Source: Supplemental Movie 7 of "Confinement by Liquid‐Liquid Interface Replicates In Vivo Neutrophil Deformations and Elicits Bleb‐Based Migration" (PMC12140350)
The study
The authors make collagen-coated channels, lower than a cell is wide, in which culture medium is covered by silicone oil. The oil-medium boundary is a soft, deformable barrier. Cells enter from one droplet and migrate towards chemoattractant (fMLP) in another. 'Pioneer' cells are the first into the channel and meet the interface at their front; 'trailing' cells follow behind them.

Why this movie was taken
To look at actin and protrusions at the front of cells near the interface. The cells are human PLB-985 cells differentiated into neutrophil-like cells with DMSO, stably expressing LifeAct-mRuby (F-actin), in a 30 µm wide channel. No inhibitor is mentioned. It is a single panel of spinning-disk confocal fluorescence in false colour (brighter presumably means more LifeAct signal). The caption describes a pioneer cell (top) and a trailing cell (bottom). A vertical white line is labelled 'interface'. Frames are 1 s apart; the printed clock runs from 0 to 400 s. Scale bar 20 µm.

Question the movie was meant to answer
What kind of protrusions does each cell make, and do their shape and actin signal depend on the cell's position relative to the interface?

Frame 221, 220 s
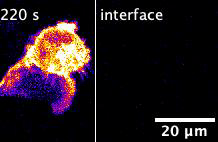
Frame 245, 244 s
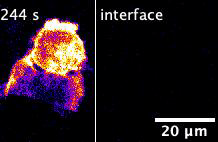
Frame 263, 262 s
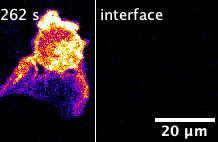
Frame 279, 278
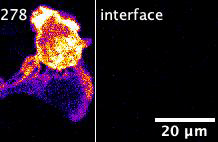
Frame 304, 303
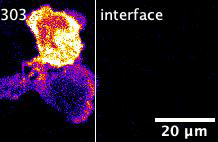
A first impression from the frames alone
Front actin seems to drain along the edge away from the pioneer, and the first bleb forms where it fades first. Seen: the strongest part of the band lies toward the pioneer and the middle of the front at about 205-262 s. By 303-308 s the remaining bright stretch is at the far end, and by 320 s it is almost gone. The first bleb erupts at the pioneer-adjacent end, which dimmed first; the second appears farther along after that stretch fades. Inference: a lateral wave or progressive loss of front actin sets the order and sites of blebs, rather than uniform collapse on contact. Contact or crowding beside the pioneer could start it.

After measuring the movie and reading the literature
Front actin fades patchily before neutrophil blebs
In the one cell filmed, the bright actin rim at the front of a neutrophil-like cell reaching a soft oil boundary dims first next to its neighbour and then fades in patches over roughly 20 seconds as two blebs appear, which is not enough to show a wave of fading that decides where blebs form.

First, what is missing. This is one cell making one transition with two first blebs. There is no membrane or cytosol marker, so focus and detachment cannot be tested, and the cause of the fading is untested. The one count possible elsewhere came out negative: in S6, protrusions do not favour dim rim (12 of 18, 11 of 18 and 8 of 15 events below median rank; p 0.23 to 0.82).

As the trailing cell nears the drawn boundary it carries a broad LifeAct-bright front, strongest toward the pioneer (thirds 124/93/63 at frames 200-215). The short tip beside the pioneer reaches half-brightness first, at frames 298-308, in 3 of 3 channels. Bleb 1 emerges near it at frames 306-308, and bleb 2 farther along at 318-320. Nucleus and rear strand stay steady, so global bleaching or defocus does not explain the loss. That much of the first reader's account holds.

A one-way drain does not. At frames 303-310 two bright patches remain, not one at the far end. The far half brightens before fading (35, 68, 81, then 26). In 3 of 3 channels the free end is half gone no later than the inner patch, mostly before it. Bleb 1 rises at the border of the dimmed tip and a rim patch still at 98 against 106 earlier. Local loss clearly precedes only one of two blebs: bleb 2, by about 2-6 s.

Some measurements favour the first reader. With the tip included, luma gives rho 0.81 (p 0.0008), red 0.53 (p 0.06) and LUT 0.44 (p 0.13). Without it, values are 0.59, -0.02 and -0.23. Wide boxes place half-loss at about frame 306 under bleb 1 and 313 under bleb 2. A jumping, tip-first loss is therefore possible; a smooth wave is unlikely.

The best reading is a patchy breakdown of the front actin network, with membrane then bulging past what remains: the ordinary pseudopod-to-bleb switch. A trigger by boundary resistance is inferred, because the line is drawn. Glare or contact from the pioneer could shape the tip reading.

The paper shows this same cell in Figure 6G and reports the switch, but not the order of loss; the Figure S11E image could not be opened. Nearest known work is PMC9037949, with weakened F-actin at Dictyostelium bleb sites. What remains new is the timing along one front, of modest interest.

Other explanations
1. Lateral loss wave starting beside the pioneer and setting bleb order (first reader). For: tip first; bleb 1 site fades before bleb 2 site; luma rho 0.81. Against: free end fades no later than the inner patch in 3 of 3 channels; no trend without the tip in LUT and red; far half brightens first; part of bleb 1's rows fade after the bleb; no dim-rim preference in S6. About 18%.

2. Uniform collapse on contact. For: much of the rim falls within about 10 s. Against: median half-times span f298-318, wider than the bootstrap ranges of mostly 1-5 s, up to 9 s. About 8%.

3. Local tilt or lifting of the front out of focus. For: single plane, no normaliser. Against: nucleus and rear strand steady, blebs visible in the same plane. About 8%; not excluded.

4. Glare, crowding or contact from the very bright pioneer explains the early tip change. For: tip adjoins it. Against: cannot explain the rest of the rim. About 6% as the main explanation; possible for the tip.

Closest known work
Nearest, opened: PMC9037949 (passages). Dictyostelium blebs under agarose; gaps or weakened F-actin at nucleation sites before or just after detachment (39 blebs for intensity, with membrane images). Same: local actin weakening near a bleb's start. Differs: organism, no pseudopod band collapsing at a liquid boundary. Left as new here: only the timing along one front of one neutrophil-like cell.

PMC12140350 (source, opened): same cell and switch; order of fading not analysed.

PMC7007555 (passages): load raises blebbing within 10 s; blebs leave an F-actin scar that dissipates over tens of seconds.

PMC5532237 (passages): blebs form with an intact F-actin scar; site follows geometry, often concave flanks of pseudopods.

PMC3989058 (passages): review of detachment and cortex rupture, and of lamellipodium-bleb switching.

PMC7028084 (listing only): reduced Arp2/3 triggers T-cell blebbing.

PMC9033267 (listing only): HL-60 leading-edge fluctuations.

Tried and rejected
- S6 test of whether blebs start where rim actin is dim. A first version gave mean rank 0.39 v null 0.50 (60 events), but many events were segmentation dropouts. Rerun with dropouts removed and persistent growth required: mean rank 0.47, 0.53, 0.55 v null about 0.51, p 0.23, 0.71, 0.82, n = 18, 18, 15. The tendency is withdrawn.
- Moving-contour kymograph: jumps at f240 and late, only coarse thirds kept.
- Sigmoid fits failed near the bleb 1 neck; half-level crossings used instead.
- Wide boxes suggested clear early dimming under bleb 1; finer rows and columns showed the loss is in the tip rows and inner columns, with the outer rim at y 82-89 still bright.
- Bleaching and repeated frames rejected.
- Later S7 lobes arise on and beside bleb 1, not progressively toward the free end.
- A check crashed and gave no result.

